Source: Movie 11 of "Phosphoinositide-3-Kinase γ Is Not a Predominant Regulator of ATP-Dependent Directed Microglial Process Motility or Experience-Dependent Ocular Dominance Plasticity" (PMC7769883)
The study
The authors use drugs and knock-out mice to test which signals downstream of the microglial ATP/ADP receptor P2Y12, in particular the lipid kinase PI3Kγ, take part in microglial responses to ATP and injury, and in visual cortex plasticity.

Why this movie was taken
To test cAMP signalling, slices received forskolin (10 µM), which activates adenylate cyclase, or vehicle (0.1% DMSO, control), from 10-15 min before imaging. These are acute mouse cortical slices with EGFP in microglia (green, Cx3cr1-EGFP/+), filmed by two-photon microscopy 50-100 µm deep. A glass micropipette in the tissue releases 1 mM ATP with a rhodamine dye in a 100 ms pressure pulse near the start; dye signal can leak into the early images. Frames are maximum projections of about 20 µm of tissue, one per min for 30 min. Labels suggest the control slice plays first, then the forskolin slice; the 'Control' label is still present in the last frame, and whether the clock (min:s) restarts is unconfirmed. Scale bar 20 µm.

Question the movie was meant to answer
How do microglia behave after local ATP release, and does forskolin change this?

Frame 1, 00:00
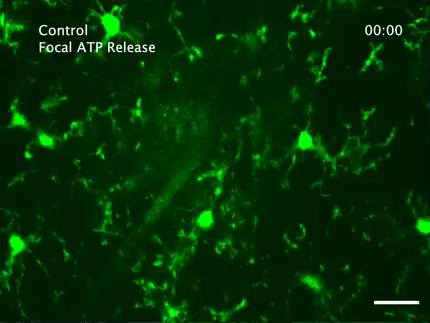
Microglia, the resident immune cells of the cortex, tile this slice: EGFP from the Cx3cr1 locus fills well-separated cell bodies and their branched processes, many of which appear as fragments because they pass in and out of the 20 µm projected. In healthy tissue these processes extend and retract continually while the somata stay largely in place. From other work, ATP leaking from damaged cells is broken down by ectonucleotidases to ADP, which activates P2Y12. This Gi-coupled receptor restrains adenylate cyclase, lowering cAMP, while its Gβγ subunits can engage PI3Kγ; actin remodelling then drives processes up the nucleotide gradient. The pipette supplies that signal without a large wound. Forskolin, by driving cAMP up, should test whether the response depends on cAMP staying low.

Here, in the vehicle-treated control, the microglia still look close to their surveying state. Their arbors, such as the long branching one reaching away from the pipette, point in various directions, and no ring of processes surrounds the tip. The pipette is probably the faint oblique streak between the cells, ending in a hazy, process-poor area; dye leakage may contribute to that haze, so it cannot be read as microglial recruitment. One still frame cannot show motility, and some cells may already be mildly altered by slicing.

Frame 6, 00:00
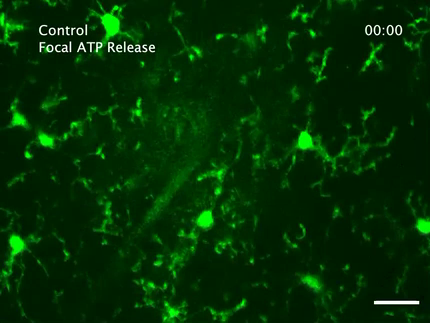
The microglia have not visibly changed: every soma, branch and process fragment keeps its place, including the processes bordering the hazy area at the presumed pipette tip. The clock still reads 00:00, so this is probably the same time point held on screen. The stillness therefore cannot be taken as resting microglia or as a failure to respond to ATP. It serves only as the starting arrangement, with no processes converging on the source and the nearest cell, just beside the pipette, holding a stubby, branched process close to it. If P2Y12 signalling is engaged, that cell and its neighbours would be expected to extend processes toward the tip over the coming minutes. The slight differences in the haze are no larger than image noise and do not indicate ATP spread or recruitment.

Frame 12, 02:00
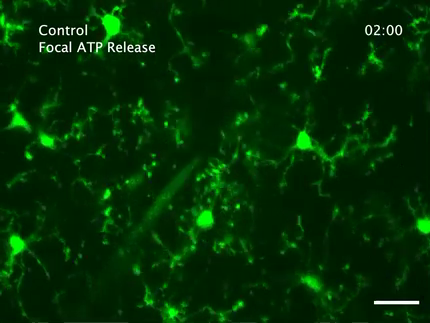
The microglia around the pipette have begun to respond, and they do so with their processes while their somata stay in place. By 02:00 the stubby branch of the nearest cell has split into a cluster of small, bulbous tips beside the pipette end, and similar bright tips have appeared among the processes across from it. Most of this reshaping comes between 01:00 and 02:00, which suits local actin remodelling of existing branches, probably driven by P2Y12 sensing ADP made from the released ATP. Elsewhere, the bushy processes near the lowest cell have thinned, perhaps as membrane is redistributed or processes leave the projected volume.

The tips have not yet closed around the source, so this is early reorientation, not convergence. The right-hand cell's long arbor, facing away, largely keeps its form, as expected if the signal is local. The haze had gone by 01:00, supporting dye that dispersed or was diluted; ATP itself may have cleared differently.

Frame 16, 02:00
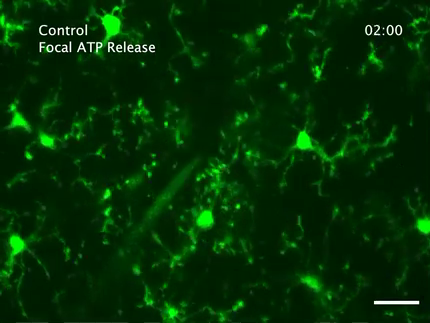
The microglia show no further response here: the bulbous tips beside the pipette end, the processes facing them across the gap and all the somata keep their places and shapes. The clock also stays at 02:00, so this is almost certainly one time point held on screen, not a pause in the response. In other work, microglial processes drawn to ATP advance by roughly a micrometre or more per minute, so a real further minute would probably have shifted at least some tips.

The arrangement at two minutes therefore stands as before. The nearest cell has bulbous tips close to the source, but the tissue just beyond the pipette end is still largely free of processes. Whether those tips are truly chemotactic depends on whether they and their neighbours move into that gap in the coming minutes.

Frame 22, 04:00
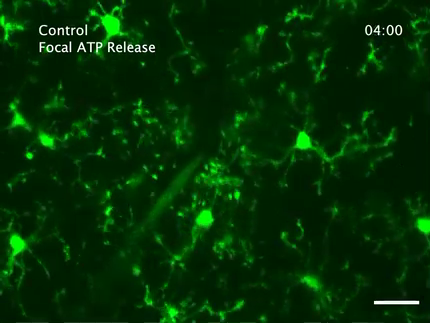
The nearest microglia is redistributing its arbor rather than moving its body. Between 02:00 and 03:00 its scattered bulbous tips gather into a denser patch beside the pipette end, while the branches between patch and soma become sparser. By 04:00 the patch is more compact. This fits membrane and cytoplasm being shifted into the leading processes by actin remodelling, probably under P2Y12 signalling, though a change in depth within the projected volume could also crowd the tips together.

A directed response is only starting. Part of the nearest cell's patch spreads sideways, and the tissue beyond the pipette end remains nearly empty. Across the gap, processes break into more beaded tips, from about 15 to 21, but their inner edge advances by only about 1 µm. The clearest inward movement is in processes on the side facing the right-hand cell, which slide roughly 2–3 µm toward the empty tissue beyond the tip. The right-hand cell keeps its long outward arbor, and a distant process fragment curls into a hook, more like continuing surveillance. The strongest reorganisation is still in the cell closest to the ATP, but its neighbours have begun to take part.

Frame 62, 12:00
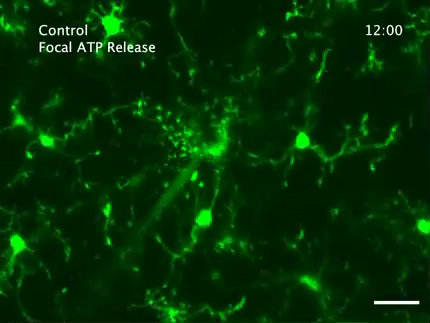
The microglia now converge on the ATP source, sending processes inward while their somata stay put. The nearest cell's patch first condenses into a bar. By 06:00 it meets processes closing in from the side facing the right-hand cell, forming an L-shaped front, and by 12:00 this front packs tightly near the pipette end. Its densest part advances roughly 15 µm, just under 2 µm/min, and the processes facing the right-hand cell close in at about 1.3 µm/min. These rates resemble the 1.5 µm/min reported for a 1 mM ATP pipette in hippocampal slices (PMC6498419). Across the gap, a swarm of bulbous tips gathers and drifts inward, reaching the source mainly between 10:00 and 12:00. Thin, sparse stalks now link the nearest soma to the front, consistent with membrane and cytoplasm shifting into the leading ends.

Approach from several sides makes chemotaxis much more likely than local ruffling or a depth shift, so the earlier sideways spread now looks like part of the closing front. P2Y12-driven actin polymerisation with cAMP kept low is the probable mechanism, though this control alone cannot test it. Movement long after a 100 ms pulse suggests lingering nucleotide, pipette leakage or relayed ATP release. The right-hand cell's outward arbor persists, so recruitment remains local.

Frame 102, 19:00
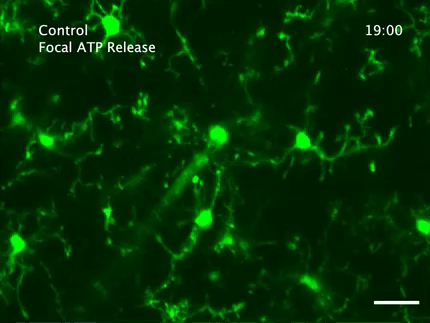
The microglia complete their convergence, packing process tips into one compact ball. The arms of the L-shaped front close on each other, the swarm across the gap drifts in, and by 16:00 they have fused visually into a rounded mass, which tightens to about 8.5 µm wide by 17:00. Its assembly from surrounding tips argues against an arriving soma, though a cell body rising into the projection cannot be fully excluded. The ball sits on the pipette's axis, roughly 10 µm past the clearly visible end of the streak. By 18:00–19:00 faint EGFP joins the two, so the fine tip probably runs unseen into the ball, and the processes have homed to its mouth.

Recruitment is largely over by 17:00 and the gradient has probably weakened. From 15:00 to 19:00 the signal along the neck behind the ball rises by about a third while the streak farther back does not, probably as process membrane spreads back over the glass. Tips left outside lose their beaded look and regroup as branched clumps, as in surveillance. Meanwhile neighbouring processes, including an inward branch of the right-hand cell, lengthen into the depleted surround, either late recruits or re-tiling it. Nearby somata still hold their places.

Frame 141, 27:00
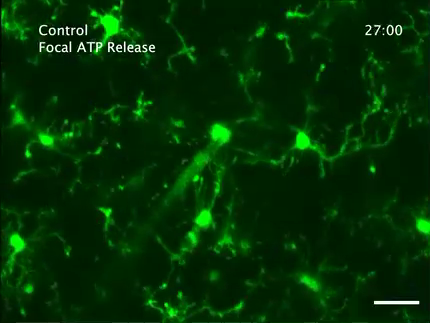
The microglia now hold the response while the surrounding network goes back to surveying. The ball of process tips stays at the same site and roughly the same 8 µm size, becoming only slightly lobed, and thin stalks still tie the nearest soma to it. EGFP along the neck behind the ball also holds its level, so the processes there have stopped spreading. With no second wave arriving, the attractant gradient has probably collapsed, while adhesion among the packed tips or residual nucleotide may keep them together.

The clearest movement is away from the source. Between 21:00 and 27:00, mostly in the last three minutes, the right-hand cell's outward arbor grows and rearranges side branches until they nearly bridge the gap to the process fragment beyond, while its inward branch gains little. This looks like ordinary surveillance, so that cell is not globally drawn to the ATP. The clump flanking the ball shrinks steadily to less than half its area by 27:00, through retraction, late incorporation or loss of focus.

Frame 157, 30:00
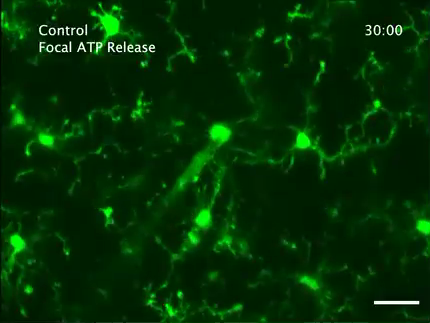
The microglia keep the ATP response stable to the end. The ball of process tips neither moves nor recruits further and looks slightly rounder, its thin stalks still reaching the nearest soma. Adhesion or residual nucleotide could hold it together with little remaining gradient.

The new event is away from the source. Between 27:00 and 28:00, side-branch tips of the right-hand cell's outward arbor, where they had met the process fragment beyond, collapse into a bright knot about 4.5 µm wide. It persists while stray tips around it clear, then shrinks slightly by 30:00 as thin strands reach it from the neighbouring branch and from the fragment. This resembles a miniature convergence, perhaps on a small spontaneous ATP release or damaged structure. In other mouse slices, processes of one to four nearby microglia spontaneously converge on a focal point within minutes (PMC5237828). Tips crowding in depth could also contribute. My earlier reading of this arbor's growth as ordinary surveillance is therefore less certain, since a second local cue may have guided it.

This vehicle slice shows robust convergence, but without forskolin frames, cAMP's role remains untested here.

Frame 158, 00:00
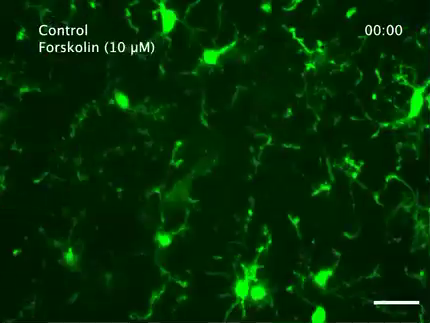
The movie has changed slices, so these are different microglia and nothing here continues the earlier response: the clock restarts at 00:00 and the label now reads forskolin (the persisting "Control" is probably a leftover). With adenylate cyclase driven for 10–15 minutes, cAMP in these cells should already be raised, though EGFP does not report it.

Even so, the microglia keep branched processes and spread-out somata, including a close pair, and the arbors have not obviously collapsed. In hippocampal slices, a higher forskolin dose (25 µM) cut microglial surveillance by 43% and ramification by 22% (PMC6916289). A loss of that size could go unnoticed in this single projection, and slices vary anyway.

The faint oblique streak is probably the pipette, tapering into process-poor tissue with no tips gathered there. The nearest processes are short fragments on either side and a branch from the soma beneath. If convergence requires low cAMP, these should fail, or arrive late, at the ATP source; if not, a ball should form by about 16 minutes, as in the control.

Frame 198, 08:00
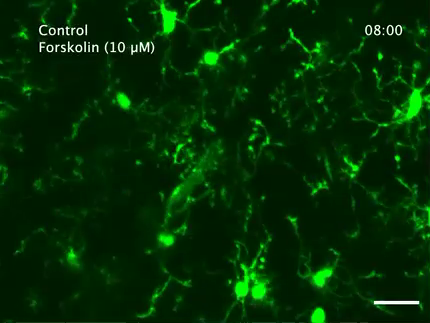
The forskolin-treated microglia respond to the ATP: their processes reorganise around the source while their somata hold position, so raised cAMP, if achieved, has not blocked the early response. By 04:00 the hazy patch has become a narrow streak edged with beaded EGFP, probably processes from the soma beneath spreading along the pipette wall. By 08:00 fine tips dot much of its length. The short fragment flanking its far end splits into bulbous tips by 04:00–05:00, which then multiply. A looser scatter of tips among the more distant processes, toward the upper soma, moves inward at roughly 1–2 µm/min between 05:00 and 08:00, a pace like the control's front. The close pair's branches also remodel toward the gap, more slowly.

There is no compact ball yet. The control's front had joined up by 06:00, whereas these tips remain dispersed, perhaps because they started farther from the source or because a glass surface is being coated too. One slice with different pipette placement cannot separate these from a drug effect. My earlier picture of the streak as simply the pipette is too narrow, since it now includes microglial membrane.

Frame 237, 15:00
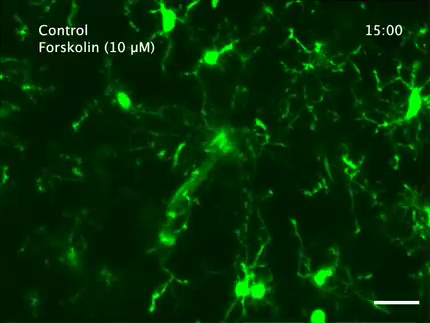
The forskolin-treated microglia now converge on the ATP source, so raised cAMP, if achieved, does not prevent this step. The scattered tips draw inward around the streak's far end from 09:00 to 11:00, form a dense cap by 13:00, and by 15:00 pack into a patch about 10 µm wide. The flanking fragment loses its surrounding tips and straightens into a smooth rod. Thin stalks now run toward the patch from the cells beyond, including the upper soma, suggesting recruitment from several cells, probably by P2Y12-guided actin growth. The beaded branches of the close pair become sparser and thinner.

The source fills only one to two minutes later than in the control, so my suggestion of slower convergence is weakened. High cAMP may not override Gi signalling, or Gβγ and PI3Kγ may suffice; in other slices raised cAMP even enlarged the ADP-evoked current through P2Y12 (PMC6916289). One slice cannot tell.

The soma beneath begins to dim and flatten at about 13:00, while a bright bead on the streak just above it, small at first, brightens. Its cytoplasm may be shifting into processes along the pipette, though a depth change could look similar.

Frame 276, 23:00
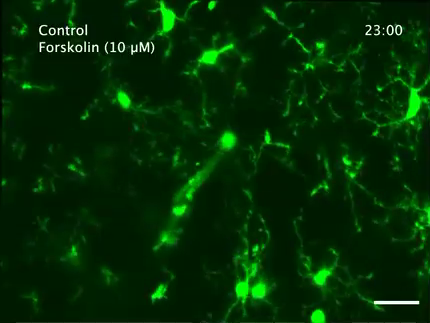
The forskolin-treated microglia finish converging, packing their process tips into a compact ball at the far end of the streak. The ragged patch rounds up mostly between 15:00 and 16:00, and the ball then stays about 7–7.5 µm wide while its edge smooths, slightly smaller than the control's. Timing and size nearly match the control, so raised cAMP, if achieved, did not prevent convergence here, and my idea of a slower response finds little support.

Recruitment then gives way to local remodelling. Loose tips and stalks around the ball thin out, while a process beside it extends an arm away by 18:00–19:00. From 20:00 the close pair sprout knobbly branches near their somata, probably renewed surveillance as the gradient fades.

Along the streak the bead roughly doubles in area, while the soma-like body beneath dims, becomes irregular and loses about half its bright area. By 23:00 the bead, about 14 µm farther along the glass, is the larger of the two, and a branch below the old soma shortens into a clump. The bead grows in place rather than sliding up, which fits cytoplasmic redistribution better than a whole soma travelling. Part of the cell body moving along the pipette, or a depth shift, remains possible.

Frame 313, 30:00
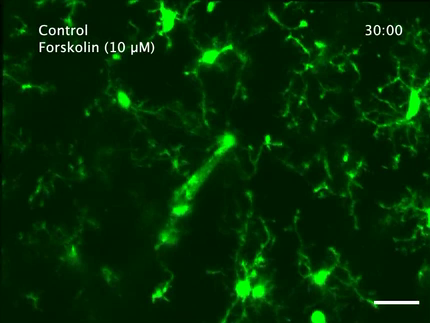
The forskolin-treated microglia hold their convergence while their other processes return to local exploration. The ball stays at the streak's far end without a second wave of recruits. From about 26:00 it turns less round, and by 29:00–30:00 EGFP brightens along the neck behind it, so ball and streak form one continuous shape about 11 µm long and 5.5 µm wide. Process membrane is probably spreading back along the pipette as the gradient fades, as the control's neck also suggested, though a slight depth shift could reveal the same material. The bead keeps its place and enlarges a little more, while the soma-like body beneath stays dim.

Away from the source, the close pair's knobbly branches gather into a bulbous-tipped trunk by 24:00–27:00, then thin by 30:00 without advancing on the ball. The process beside the ball shortens the side arm it had extended, and a distant branch sprouts a bulbous tip by 28:00. Such uncoordinated growth and retraction suggests surveillance.

Convergence therefore formed and persisted much as in the control, suggesting that forskolin does not abolish it. One slice per condition, with cAMP unmeasured, cannot exclude subtler effects.

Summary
Microglia detect extracellular ATP largely through ADP acting on P2Y12, known from other work to couple to Gi and direct actin-driven process growth. In the control slice, the microglia kept their somata in place and sent processes instead. The nearest cell's branch broke into bulbous tips by 02:00, and these gathered into a denser patch by 04:00 as neighbouring processes began to edge inward. Processes from several flanks advanced at roughly 1–2 µm/min, reached the source by 12:00 and packed into a ball about 8.5 µm wide by 16:00–17:00. EGFP then spread back along the neck behind it. The ball persisted to 30:00 while processes elsewhere kept remodelling, suggesting that the attractant gradient had faded.

In the forskolin slice, different microglia did much the same. Tips multiplied around the pipette by 08:00, capped its far end by 13:00 and formed a ball about 7.5 µm wide by 16:00. That ball held to 30:00, stretching as EGFP spread along the neck behind it, probably as process membrane covering the glass.

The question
The movie answers the question partly. Microglia clearly respond to local ATP by converging their processes on the source: compare control 00:00 and 02:00 with 12:00, 16:00 and 27:00. Control somata stayed put; in forskolin one cell body beside the pipette dimmed, while the others held position. Forskolin did not abolish convergence. Tips surrounded the pipette at 08:00, had balled up by 16:00 and remained at 30:00, with the source filling only one to two minutes later than in the control. Balls in three other control slices of the same study formed between about 10:00 and 18:00, so this delay lies within ordinary variation, whereas a P2Y12 knock-out slice formed none by 30:00. Convergence therefore seems to tolerate forskolin treatment. However, with one slice per condition, different pipette surroundings and unmeasured cAMP, the movie cannot exclude modest effects on speed, recruitment range or process shape, nor show that cAMP is irrelevant to the response. Surveillance may be more sensitive: 25 µM forskolin reduced it by 43% in hippocampal slices (PMC6916289).

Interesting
1. One control microglia extended its outward arbor while an inward branch also lengthened; at 28:00 side-branch tips that had met a neighbouring process fragment condensed into a knot. Branches of one cell may follow separate local cues. I am confident of the growth, less of its cause. Imaging an extracellular ATP sensor alongside EGFP, with P2Y12 blocked, would test this.

2. EGFP spread back along the pipette in both slices, and in another control slice the ball stretched along the glass from about 4.5 to 9.6 µm, so lining the pipette is not peculiar to forskolin. What stands out in the forskolin slice is that the soma-like body beneath lost about two thirds of its bright area as a bead enlarged 14 µm away. Cytoplasm, or part of the cell body, may have moved along the glass. Confidence is low to moderate because a depth shift could mimic this. Full z-stacks, sparse labelling and vehicle-filled pipettes would separate these explanations; in other slices, pipettes without ATP drew no appreciable directed movement (PMC6498419).

3. Both balls outlasted visible recruitment by about 14 minutes. Adhesion between tips, or residual nucleotide, may hold them. Persistence is clear, the mechanism unknown. Adding apyrase or a P2Y12 antagonist after 16:00 would show whether continued signalling is needed; blocking integrins would test adhesion.

